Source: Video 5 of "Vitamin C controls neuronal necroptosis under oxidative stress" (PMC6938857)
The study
The authors let cultured neuronal cells accumulate vitamin C (ascorbic acid), oxidise it inside the cells with a short hydrogen peroxide treatment, and study what this does to the cells.

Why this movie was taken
It is the live-cell view of N2a (Neuro2a, mouse neuronal line) cells after treatment. The legend does not restate the treatment; by the paper's general protocol it is probably 200 µM ascorbic acid for 36 h, then 500 µM H2O2 for 30 min, removed before imaging. Single four-colour view: CellMask (white), plasma membrane; MitoTracker Red CMXRos (red), mitochondria, with staining used as a readout of mitochondrial membrane potential; Hoechst (blue), nuclei; Alexa Fluor 488 phalloidin (green), an actin-binding probe used to report plasma membrane integrity. Confocal, 63x oil objective, z-stacks of 6 or 10 planes over time, 37 °C and 5% CO2. Frame interval, total duration and scale are not given; no clock is visible in the frames supplied.

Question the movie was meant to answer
How do cell shape, plasma membrane, mitochondria and nuclei change over time after the treatment, if at all, and does phalloidin staining change?

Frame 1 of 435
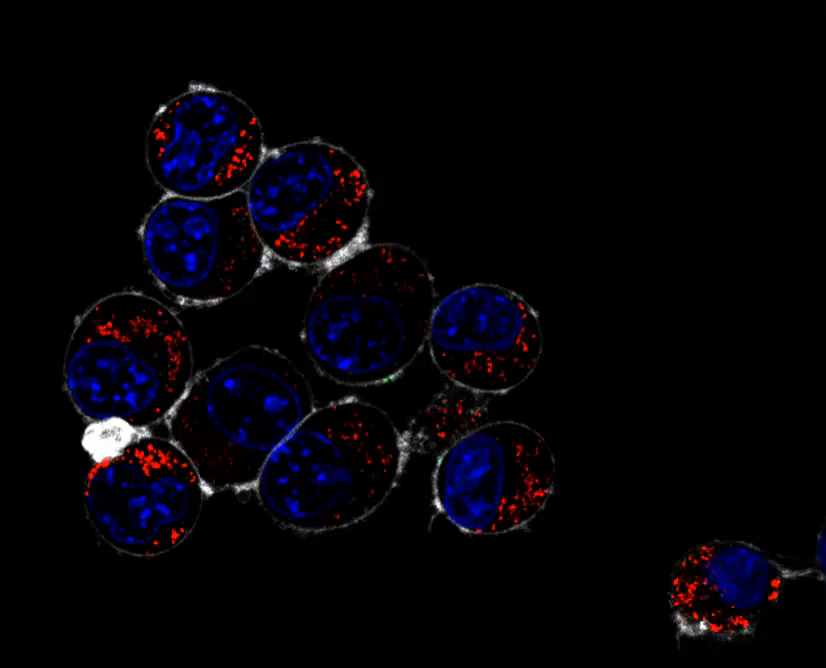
These Neuro2a cells are still sealed, but they already look stressed. Neuronal cells take up ascorbate mainly through the transporter SVCT2, and peroxide crossing the membrane can oxidise it to dehydroascorbate, which rapidly consumes glutathione in neuronal cells (PMC10324519). The experiment asks whether that load damages energy supply and the plasma membrane. Respiring mitochondria hold a negative potential that draws in MitoTracker, whereas phalloidin normally cannot cross an intact membrane, so actin labelling inside a cell would report a breach.

CellMask outlines each cell as a thin, closed rim, and the cytoplasm excludes phalloidin; only specks mark the cell edge, perhaps small local leaks or actin exposed on debris. Most clustered cells are round, with the nucleus pushed to one side, and few processes remain apart from the strand on the isolated cell. Swelling or lost adhesion could explain this, though N2a cells can be rounded anyway. Mitochondria appear as separate dots rather than long tubules, suggesting fragmentation, and MitoTracker is weaker in several of the larger cells, probably through lower potential, although uneven loading or focal plane could contribute. Nuclei are whole and carry the bright chromocentres typical of mouse cells, without apoptotic fragmentation, but the top one is irregular and the lower-left one deeply indented. The dense CellMask-rich body between two cells is probably membrane debris from a dead cell. A patch with MitoTracker dots but no nucleus, between the right-hand cells, is probably the edge of a cell lying out of plane.

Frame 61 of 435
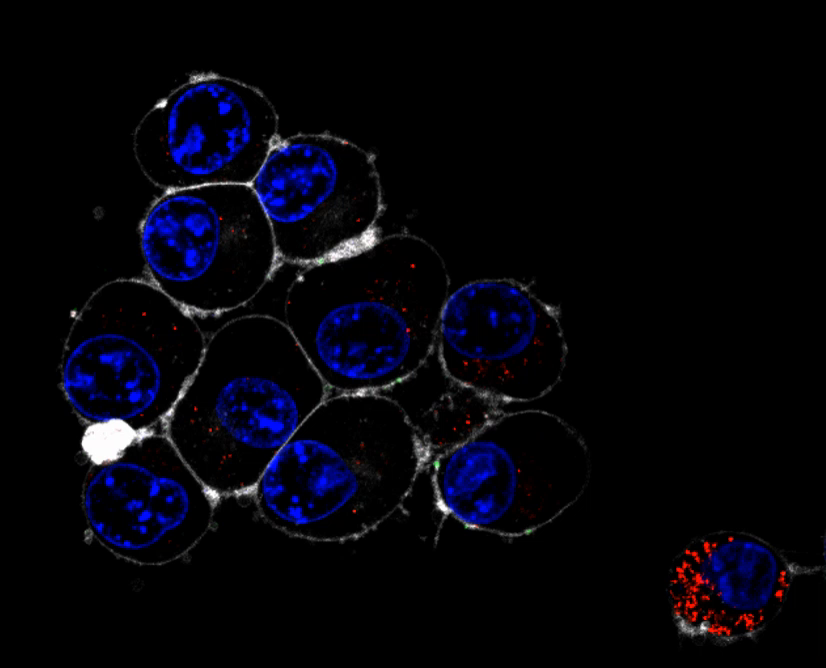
Mitochondria across the cluster lose MitoTracker in a rapid wave, and the cells then swell, while the isolated cell keeps a bright signal. The four cells that were dim at the start and the bright upper-right cell go dark first, together. The top and left-hand cells follow, then the lower-left and lower-right cells, with the right-hand cell fading last. Several late cells brighten by about a quarter to a half just before they fade, and the isolated cell brightens by about 40%, from continued loading, brief hyperpolarisation or focus. This argues against simple bleaching. CMXRos also binds thiols and can stay in place after potential falls (PMC11083894), so such complete loss suggests that dye or mitochondrial content escapes too.

Several outlines buckle as the signal goes, then smooth out as most cells widen, some by up to about a third in cross-section, and fill the gaps between neighbours. Energy failure probably slows the Na⁺/K⁺ pump, letting in ions and water.

Nuclei become rounder. Hoechst rises in the cells that have gone dark but not in the right-hand or isolated cells, which still hold MitoTracker, so the rise probably follows mitochondrial failure, through chromatin compaction or weaker dye export. The central nucleus shrinks by about a quarter, without apoptotic fragmentation. CellMask rims stay continuous and phalloidin remains in edge specks, so actin labelling shows no general breach. Faint CellMask haze inside a few cells may hint at early leakiness.

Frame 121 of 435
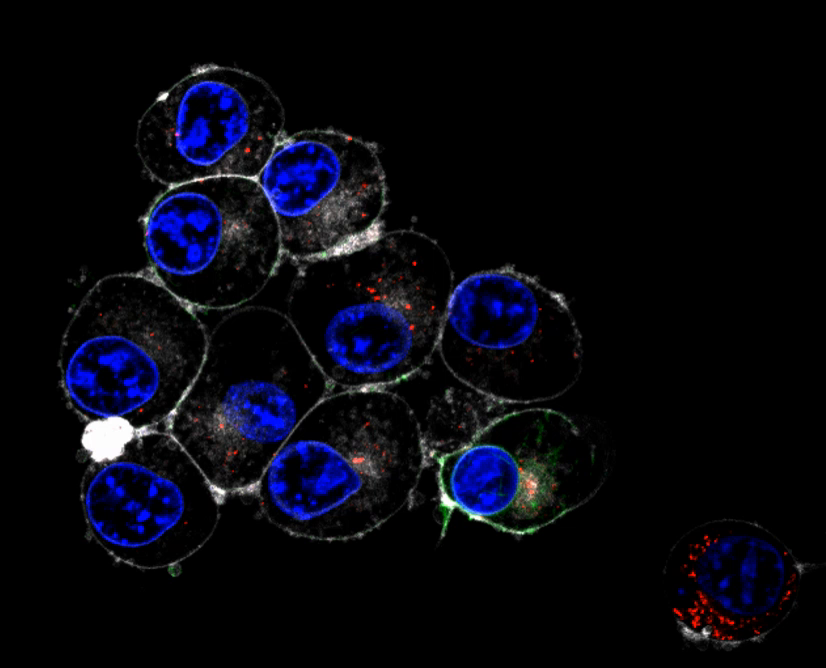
The lower-right cell of the cluster is the first to lose its membrane barrier: phalloidin enters and labels its cortex, inner strands and a ring around the nucleus. Beyond that cortex, a thin CellMask film begins to lift off, the start of a bleb. Its nucleus rounds up, shrinks and brightens, and its chromocentres blur into more even Hoechst staining, a change that starts before phalloidin spreads inside. This looks like swelling followed by necrotic leakage, without apoptotic fragmentation. Since this cell was among the last to lose MitoTracker, the order of mitochondrial failure does not predict the order of rupture.

Most other cells still exclude phalloidin from the cytoplasm. The right-hand and lower-left cells, late to lose MitoTracker, still swell by about a tenth to a fifth, while several early losers have nearly stopped. CellMask haze steadily thickens beside most nuclei, supporting the earlier hint of leakiness. The dye is probably reaching internal membranes, although endocytosis could contribute. MitoTracker spots brighten within the same haze, more likely dye binding nonspecifically than mitochondria repolarising. Faint phalloidin along several upper-left rims may mark the next breaches.

The isolated cell now swells and its MitoTracker signal falls by more than half, so it seems to be following later. Its nucleus widens by about a third in cross-section as its Hoechst thins, unlike the shrinking, brightening cluster nuclei, so it is probably swelling with the cell, though focus may contribute.

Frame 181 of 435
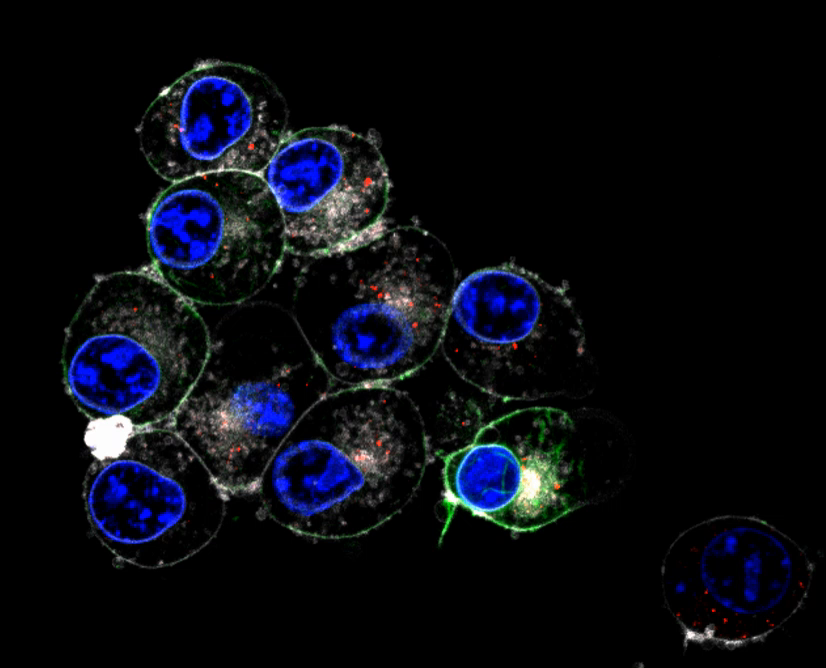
The barrier failure is now spreading through the cluster, gradually rather than as one burst. Phalloidin builds up along the rims of the upper and left-hand cells, then more weakly along the central and lower-middle cells, with faint labelling inside some upper-left cells. This probably reports slow entry through small lesions and binding to cortical actin, supporting the earlier guess that those rims marked the next breaches.

The CellMask haze resolves into small rings and grains, probably swollen organelles or vesiculated internal membranes that the dye can now reach. In the ruptured cell, phalloidin and perinuclear CellMask intensify, while its pale, actin-poor bleb balloons outward, as if membrane is detaching from its cortex. Phalloidin strands cross its nucleus, perhaps in envelope folds. The right-hand cell above it starts a similar thin-walled bulge on its outer side although its interior is still weakly labelled, so a bleb can form before strong phalloidin entry.

The isolated cell loses most MitoTracker early in the interval and its process breaks or pulls back. It swells by about a fifth in cross-section and its nucleus widens further with dim Hoechst, yet its interior still excludes phalloidin and CellMask, so mitochondrial failure again precedes detectable leakage. No nucleus fragments, which still favours necrotic death.

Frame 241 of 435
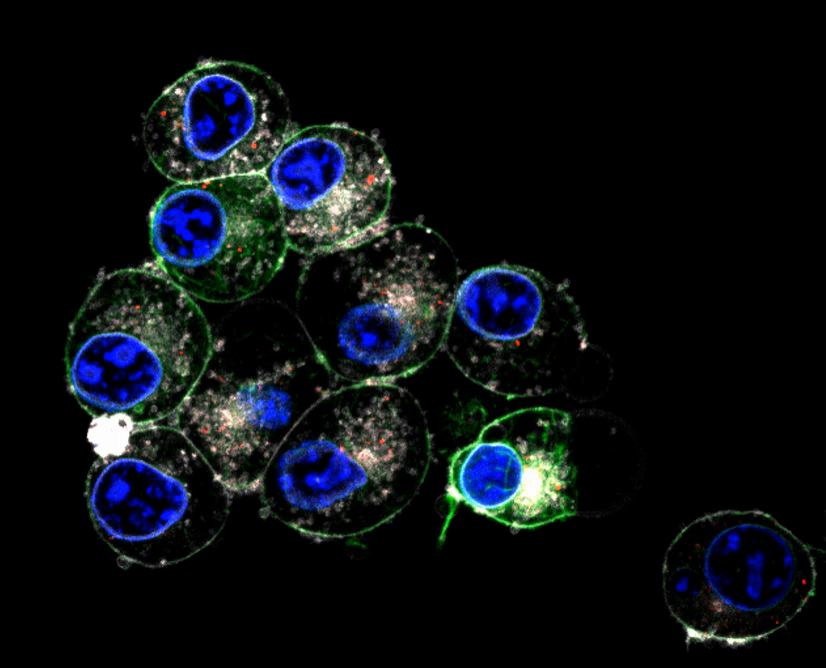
The second clear barrier failure is a slow one: the upper-left cell that already had a labelled rim fills steadily with phalloidin, which picks out a fine internal actin mesh. Its nucleus keeps sharp chromocentres, unlike the first ruptured cell, so blurred chromatin is not required for entry. Gradual filling fits small lesions, since labelled phalloidin is only about 1.3 kDa, though binding rate and actin content also affect brightness. The left-hand neighbour follows more weakly, while the lower-left cell's interior stays nearly unlabelled.

The isolated cell now joins the sequence: phalloidin appears along its rim, CellMask haze forms beside its nucleus and most remaining MitoTracker spots fade, supporting mitochondrial failure before leakage. It still widens by about a tenth, whereas cluster cells barely enlarge, so entry there is advancing without much additional swelling.

The ruptured cell's bleb deepens by about two fifths, partly because its actin boundary draws inward and flattens into a sharp, straight edge. Membrane and cortex therefore move apart from both sides. The bulge on the cell above it rounds up into a small pale dome, probably by the same separation. Nuclei still do not fragment.

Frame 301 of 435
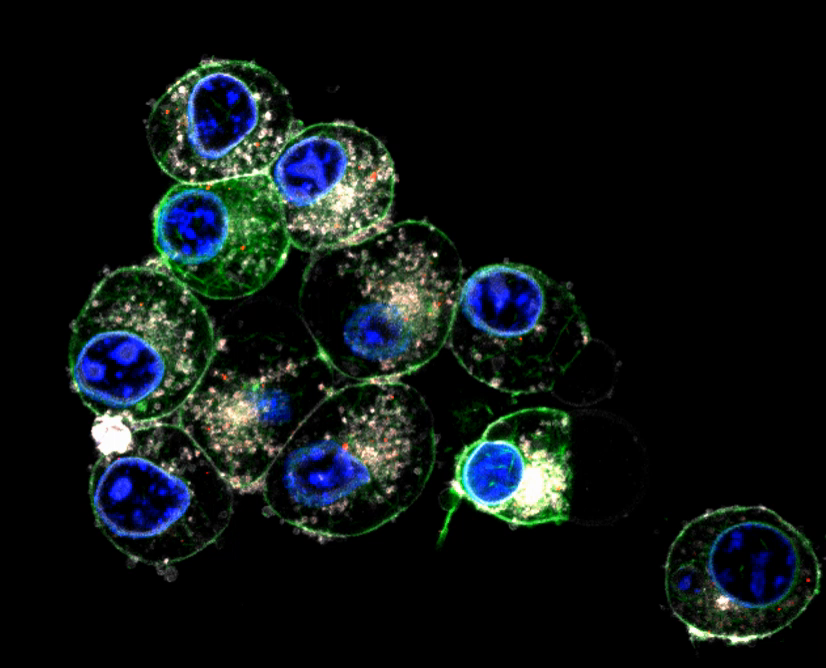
Phalloidin entry is now becoming general across the cluster, still by slow filling rather than sudden rupture. The upper-left cell brightens steadily and resolves its actin into thicker cortical bundles and a denser internal mesh, as binding sites fill behind a leaky membrane. Its left-hand neighbour labels more strongly, and fine strands appear inside the right-hand cell, whereas the lower-left cell lags. These differences probably reflect lesion number or size, and how much actin each cell offers for binding.

The right-hand cell's bleb enlarges into a thin, actin-poor dome, while the first ruptured cell's bleb hardly grows, supporting local membrane-cortex detachment.

The isolated cell gains a brighter phalloidin rim, CellMask-labelled grains and stronger nuclear-edge Hoechst, consistent with advancing permeability. The small Hoechst-positive body beside its nucleus was already present, so it is probably a micronucleus rather than new apoptotic fragmentation. MitoTracker shows no recovery. Two central nuclei look smaller or blurrier, but a shifting focal plane could explain that.

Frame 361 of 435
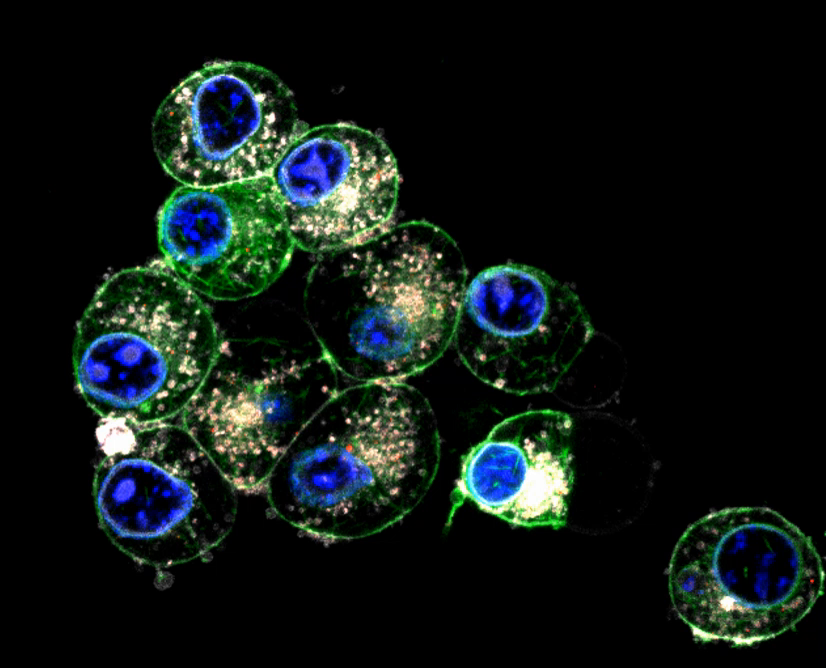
The cluster now continues its slow leakage with its cell shapes almost fixed, which suggests that swelling has largely run its course while dye still enters. Phalloidin rises by about a quarter to a third or slightly more in cells that lagged: short actin strands become clearer inside the right-hand, top and lower-middle cells, and faint labelling appears beside the lower-left nucleus. The isolated cell gains proportionally most, by about three quarters, with more CellMask grains. The upper-left cell stops brightening midway but shows clearer bundles, so its accessible actin may be nearing saturation. A focal shift midway may exaggerate some gains.

A dark, CellMask-rimmed bleb that already sat at the base of the first ruptured cell's process now fills with phalloidin and shrinks to a bead, probably as leaked actin or actin from the process enters it. The large blebs stay actin-poor and change little, suggesting that local detachment has slowed. MitoTracker shows no sustained recovery, and nuclei remain whole, without apoptotic fragmentation. Most nuclei shrink slightly. The central nucleus keeps losing area, by about a third, but it now dims as it shrinks, so it is probably leaving the focal plane; compaction should have brightened it.

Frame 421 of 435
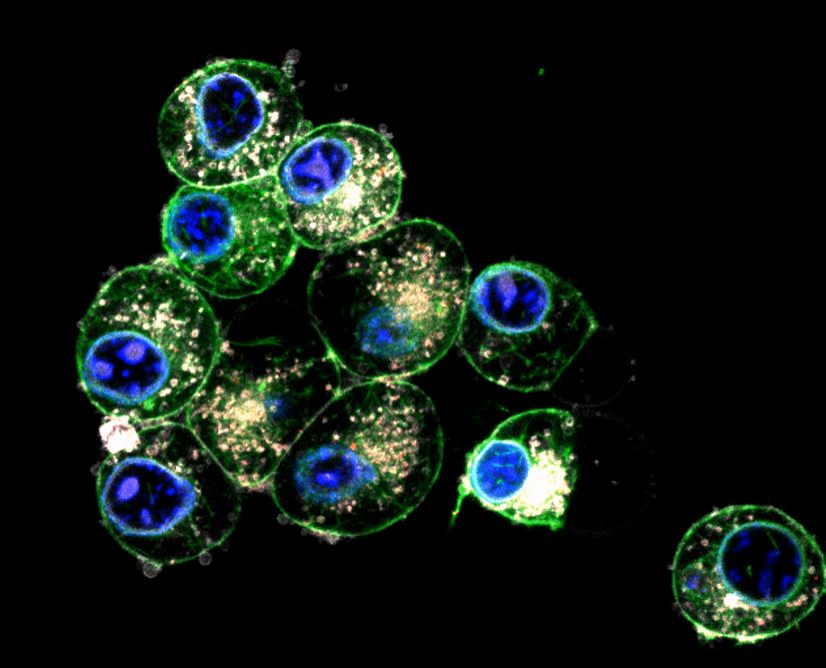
The cells are now close to an end state: their shapes hold, and phalloidin keeps seeping into interiors that are already leaky. Labelling rises by about a fifth to a third in most cluster cells, including the top and right-hand ones, and most in the isolated cell, the last to leak. Only the upper-left cell barely changes, supporting near-saturation of its accessible actin; the first ruptured cell is too bright to judge.

Short phalloidin strands become clearer over the isolated and lower-left nuclei, as seen earlier in other cells. They could be actin in envelope folds or inside the nucleus, though cortical actin above or below could contribute. Nuclei still stay whole.

The apparent gap between the upper-left and central cells belongs to the lower central cell. It is the lobe that cell pushed into this space while swelling early on, now bounded by a faint, actin-poor rim and free of organelles. A phalloidin cable spans its base, so membrane and cortex have probably separated here too. The two right-hand blebs stop growing, and their rims look fainter and speckled, perhaps from vesiculating membrane or a focal shift. The bead on the ruptured cell's process shrinks into its shaft. Small CellMask vesicles now sit beside the top cell, possibly shed membrane. MitoTracker does not recover.

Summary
These Neuro2a cells probably carry oxidised vitamin C, which can drain glutathione in neuronal cells (PMC10324519). They undergo a slow, necrosis-like collapse in which mitochondria fail before the plasma membrane. No clock is given, so times are frame numbers; each image is held for 15 frames, so the movie has only 29 time points. At frame 1 the cells are closed, exclude phalloidin and hold punctate, MitoTracker-positive mitochondria. By frame 61 a rapid wave has taken MitoTracker from most cluster cells, several failing within one step, and they have swollen, probably through energy failure and ion and water entry. Hoechst rises in each cell only after this failure. By frame 121 the lower-right cell admits phalloidin and starts a bleb, while CellMask haze spreads inside its neighbours. From frame 181 phalloidin lines more rims, and haze resolves into grains, probably vesiculated organelles. The isolated cell lags but repeats the order: it swells mainly up to 241, its nucleus doubles in cross-section, and it loses most MitoTracker by 181 and leaks detectably by 241. Filling then spreads, and by 421 shapes are nearly fixed, internal actin is widely labelled, and no nucleus has fragmented apoptotically.

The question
The movie answers the descriptive question clearly and the causal one only partly. Cluster cells swell (frames 16 to 121), and two on the right bleb (from about 106 and 166, largely grown by 301). MitoTracker falls early and does not recover, although this thiol-reactive dye can also be lost for other reasons. Most cluster nuclei become rounder and brighter with Hoechst and then slowly shrink; the central ones also blur, partly through focus. Phalloidin staining does change: it is almost absent from cells at frame 1, inside one at 121, and in most by 421, so membranes lose their barrier while outlines persist. A second N2a movie from the study repeats the order: MitoTracker fades, then phalloidin enters. The legend calls this necroptosis, but nothing here reports RIPK3 or MLKL. Without an untreated, peroxide-only or ascorbate-only control, the movie cannot assign the death to oxidised vitamin C, or exclude phototoxicity.

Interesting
1. The blebs on the right-hand cells hold little actin or organelle material and end at a sharp cortical boundary, which draws inward and straightens in the ruptured cell as the membrane moves out. Membrane has probably detached from cortex (fairly sure). Imaging ezrin and PIP2 reporters, or forcing membrane-cortex linkage, would test this.

2. Round bodies inside several nuclei gain a second dye from about frame 241, clearest in the left-hand, lower-left and right-hand cells at 421. Its colour balance matches CellMask better than MitoTracker, so CellMask may bind nucleoli or chromocentres once barriers fail (moderately sure of the dye, unsure of the target). Single-dye controls and a fibrillarin reporter would tell. Short phalloidin strands over nuclei also need z-sections and a nuclear actin probe.

3. Mitochondrial failure order does not predict rupture order: the first cell to leak was among the last in the cluster to lose MitoTracker. Membrane damage may depend on local lipid oxidation or repair capacity (a guess from few cells). Tracking many cells with TMRM, a lipid-peroxidation probe and ESCRT-III, with or without ferrostatin, would test it. Removing NINJ1 would help too: in fibroblasts it is needed for permeabilisation in peroxide-induced necrosis but not in necroptosis (PMC10657445).

